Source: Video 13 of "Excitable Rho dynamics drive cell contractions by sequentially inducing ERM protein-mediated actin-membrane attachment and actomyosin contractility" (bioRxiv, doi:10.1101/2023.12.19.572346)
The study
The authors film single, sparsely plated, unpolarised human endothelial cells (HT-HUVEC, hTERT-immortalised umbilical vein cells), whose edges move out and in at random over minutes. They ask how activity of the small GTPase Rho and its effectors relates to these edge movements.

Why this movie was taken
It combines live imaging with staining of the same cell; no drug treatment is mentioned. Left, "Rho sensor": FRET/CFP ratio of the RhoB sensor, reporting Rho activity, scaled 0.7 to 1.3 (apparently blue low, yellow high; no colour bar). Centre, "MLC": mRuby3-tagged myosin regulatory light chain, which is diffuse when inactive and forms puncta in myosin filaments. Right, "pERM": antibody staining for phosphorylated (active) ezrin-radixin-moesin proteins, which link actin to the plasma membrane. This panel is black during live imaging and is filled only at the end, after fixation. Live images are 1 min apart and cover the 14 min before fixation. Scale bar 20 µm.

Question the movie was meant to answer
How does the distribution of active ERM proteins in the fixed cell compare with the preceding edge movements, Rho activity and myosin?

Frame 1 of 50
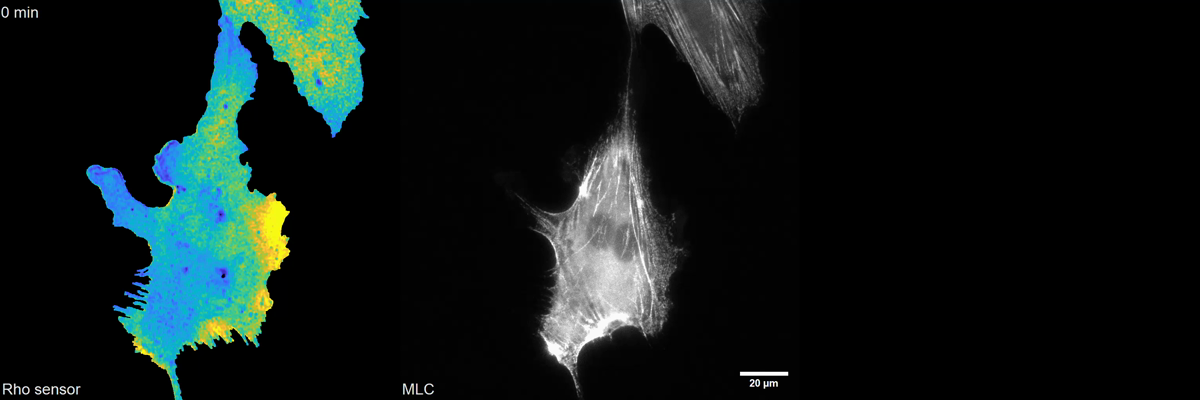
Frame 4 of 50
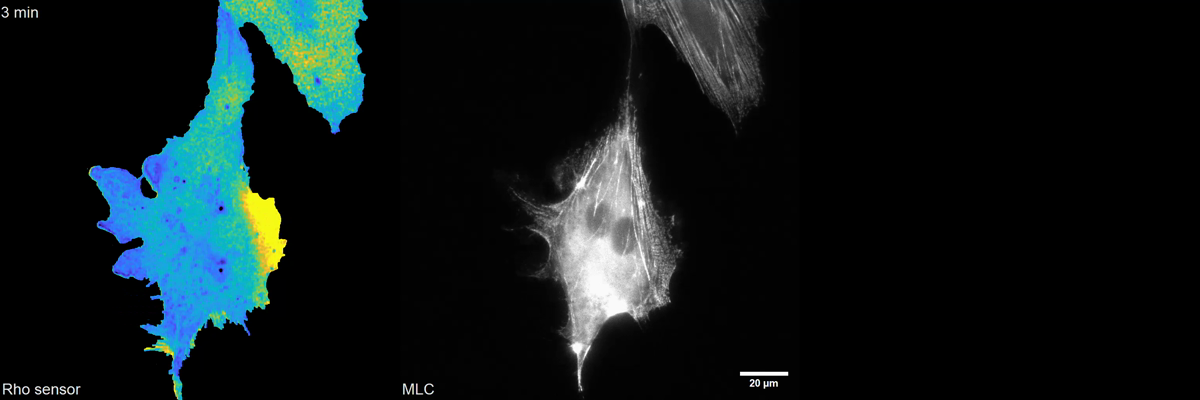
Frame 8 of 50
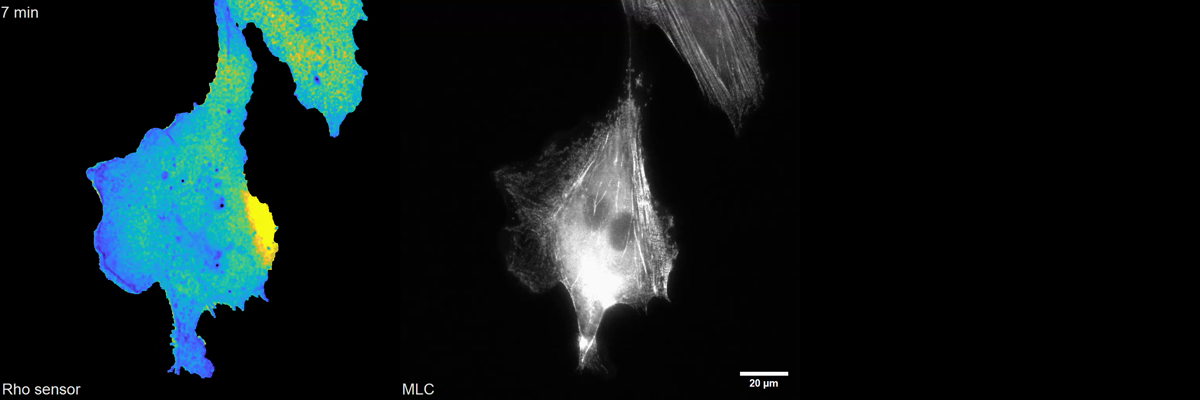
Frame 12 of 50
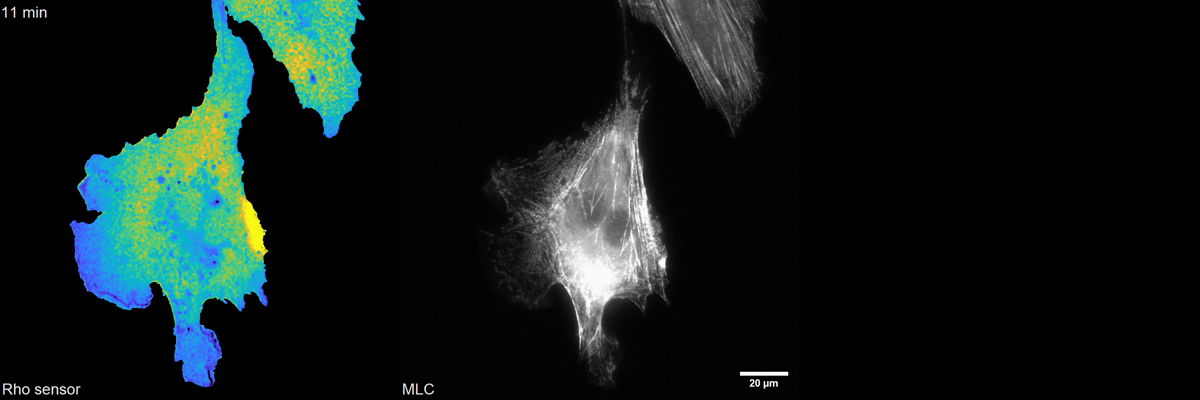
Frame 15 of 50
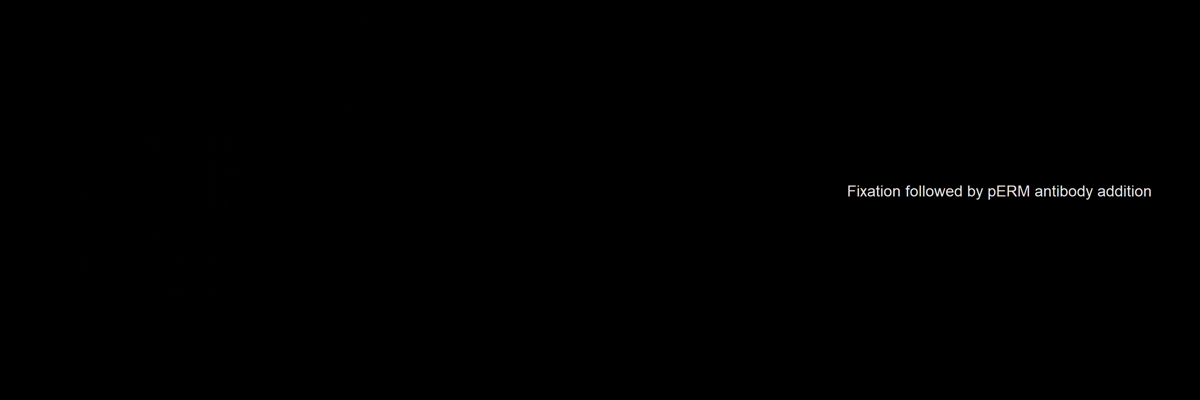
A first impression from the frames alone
Two Rho zones have opposite fates: the myosin-rich one fades within minutes and the myosin-poor one persists. Seen: at 0 min the lower concave edge has a Rho patch beside a dense myosin bundle. That patch fades by about 3-4 min as its edge withdraws quickly. The flank starts with sparse myosin, stays Rho-rich through 13 min and retracts slowly. Established: in other adherent cells myosin has been proposed as a slow inhibitor in excitable Rho networks. Inference: local assembled myosin might shorten a Rho episode, so a zone's lifetime would depend on how much myosin it starts with. Alternatively, fast withdrawal removes the Rho-rich membrane.

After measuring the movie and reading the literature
Myosin-rich Rho patch fades sooner than myosin-poor one
In one cell, an edge patch of Rho activity beside dense myosin faded within about three minutes while a myosin-poor patch stayed active for 13 minutes but shrank as myosin built up; this fits the paper's own picture of myosin slowly switching Rho off, and does not show that starting myosin sets how long a patch lasts.

First, what does not hold. That starting myosin sets how long a Rho patch lasts rests on two patches in one cell, neither filmed from onset. The two tests it needs did not clearly support it. In Video 10 (one cell, 99 window-runs, 20 clusters) the raw link between onset MLC and lifetime is strong (rho -0.60), but falls to -0.30 to -0.12 once peak Rho and edge speed are allowed for, and strong patches give +0.17, -0.08 and -0.35 at three thresholds. With inhibitors, typical edge patches were not longer: median 5 min with Y27632 and 5.5 with ML7 against 10 without drug, although the Y27632 tail was longer (one cell each, different display scales).

What is seen. When these cells pull back an edge, Rho switches on first and myosin follows. At the lower concave edge, Rho falls from 1.11 to 0.95 in 3 min beside MLC of 93 rising to 139, as the edge withdraws 5.9 µm. The flank starts at MLC 27 and Rho 1.24, and is still 1.18 at 13 min. But it also shrinks, from about 290 to 86 µm², as MLC climbs to 184. Its Rho is clipped by the display, and it tolerates high MLC for minutes. The lower edge's Rho later creeps up to 1.04 without MLC falling.

Withdrawal alone does not explain the lower patch: a static pattern predicts 1.10 at 3 min against 0.95 observed. On the flank, prediction and observation agree within 0.06, so shrinkage there may be geometric.

The broader idea, that assembled myosin goes with faster Rho loss, repeats in Video 10, the only drug-free movie testable. It survives control for Rho level, speed and patch age, every rotation of the myosin map, and exclusion of near-saturated pixels. It is correlation in one cell, and Video 13's own regression shows no clear effect.

The simplest reading is phase: the lower edge late and the flank early in the same pulse, roughly as averaged over 30 events in Fig. 4b, with MLC trailing Rho by about 200 s in 27 cells. This is inferred; cause is untested here.

The paper already names myosin as slow negative regulator, with inhibitor data and a proposed RhoGAP, as does its published version (PMC11378911); PMC7710677 models it in U2OS cells. What is left is the two-patch comparison. Deciding the lifetime rule needs many unsaturated patches followed from onset, matched for peak Rho and lamella width.

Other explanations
1. Starting myosin itself sets lifetime, beyond phase (about 10%, lowered). Tests needed: onset MLC vs lifetime with edge speed and peak controlled, and longer patches under myosin inhibition. Both run; neither clearly supports it. (a) Video 10, 99 window-runs in 20 clusters, 1 cell: raw rho -0.60 (tertile medians 11.5, 7.5, 2.5 min), clusters -0.74. With peak Rho and speed partialled out: -0.30, -0.23, -0.12 at thresholds 1.06, 1.10, 1.14 (rotation-null fraction 0.000, 0.10, 0.25). Runs peaking above 1.2: +0.17, -0.08, -0.35 (only the last significant). Duration follows peak Rho (0.83-0.86). (b) Edge-run medians at threshold 1.1, runs of at least 2 min: no drug 10 min (Video 10), Y27632 5 min (Video 12), ML7 5.5 min (Video 11). Only the Y27632 tail is longer (75th/90th percentile 16/29 vs 15/17 min; 22% vs 14% still on at the end). Edge windows above 1.1 do rise, 14% to 37% with Y27632 and 24% to 97% then 44% with ML7. One cell each, different cells and display scales, so this is weak evidence either way.
2. Fast withdrawal simply removes Rho-rich membrane (about 15% as main cause). Static-pattern test: lower edge predicted 1.17, 1.13, 1.10 at 1-3 min, observed 1.06, 1.00, 0.95, so removal alone fails. Flank: prediction and observation agree within 0.06 for all 14 frames, so its area loss could be mostly geometric rather than myosin-driven.
3. Thickness or display effects (about 10%). MLC is unnormalised brightness and flank Rho is clipped; the lower-edge Rho fall is far below the ceiling.

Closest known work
Nearest: PMC11378911, the published version of this paper (opened by keyword): same cells, same NM2 slow negative feedback, event averages and ROCK/MLCK inhibition. Left as new: only the side-by-side comparison of two patches in one cell and the single-cell onset-MLC analysis, which is inconclusive.
PMC7710677 (opened by keyword): U2OS cells; fast Rho/GEF-H1 positive and slow myosin negative feedback, model and optogenetics. Same feedback; differs in cortical pulses not tied to edge retraction and in varying GEF-H1, not local starting myosin.
Not opened (title and abstract only): PMC11966648, Rho-GEF-H1-myosin model; PMC4766498, Rho GTPases in fibroblast protrusion and retraction. Graessl et al. 2017 is cited inside PMC7710677; not retrieved.

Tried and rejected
First lower-edge ROI drifted onto the regrowing tail; redone by tracing the concave edge. The neighbour-cell control mask failed (nan), not used. Connected-component events in Video 10 gave only 4-6 complete events (duration vs onset MLC at threshold 1.08: rho -0.60, p 0.21); replaced by tracked window runs. Removal-only rejected for the lower edge, not for the flank. Video 13 window regression: no clear MLC effect. Inhibitor run lengths, at first skipped, were measured: typical patches not longer.

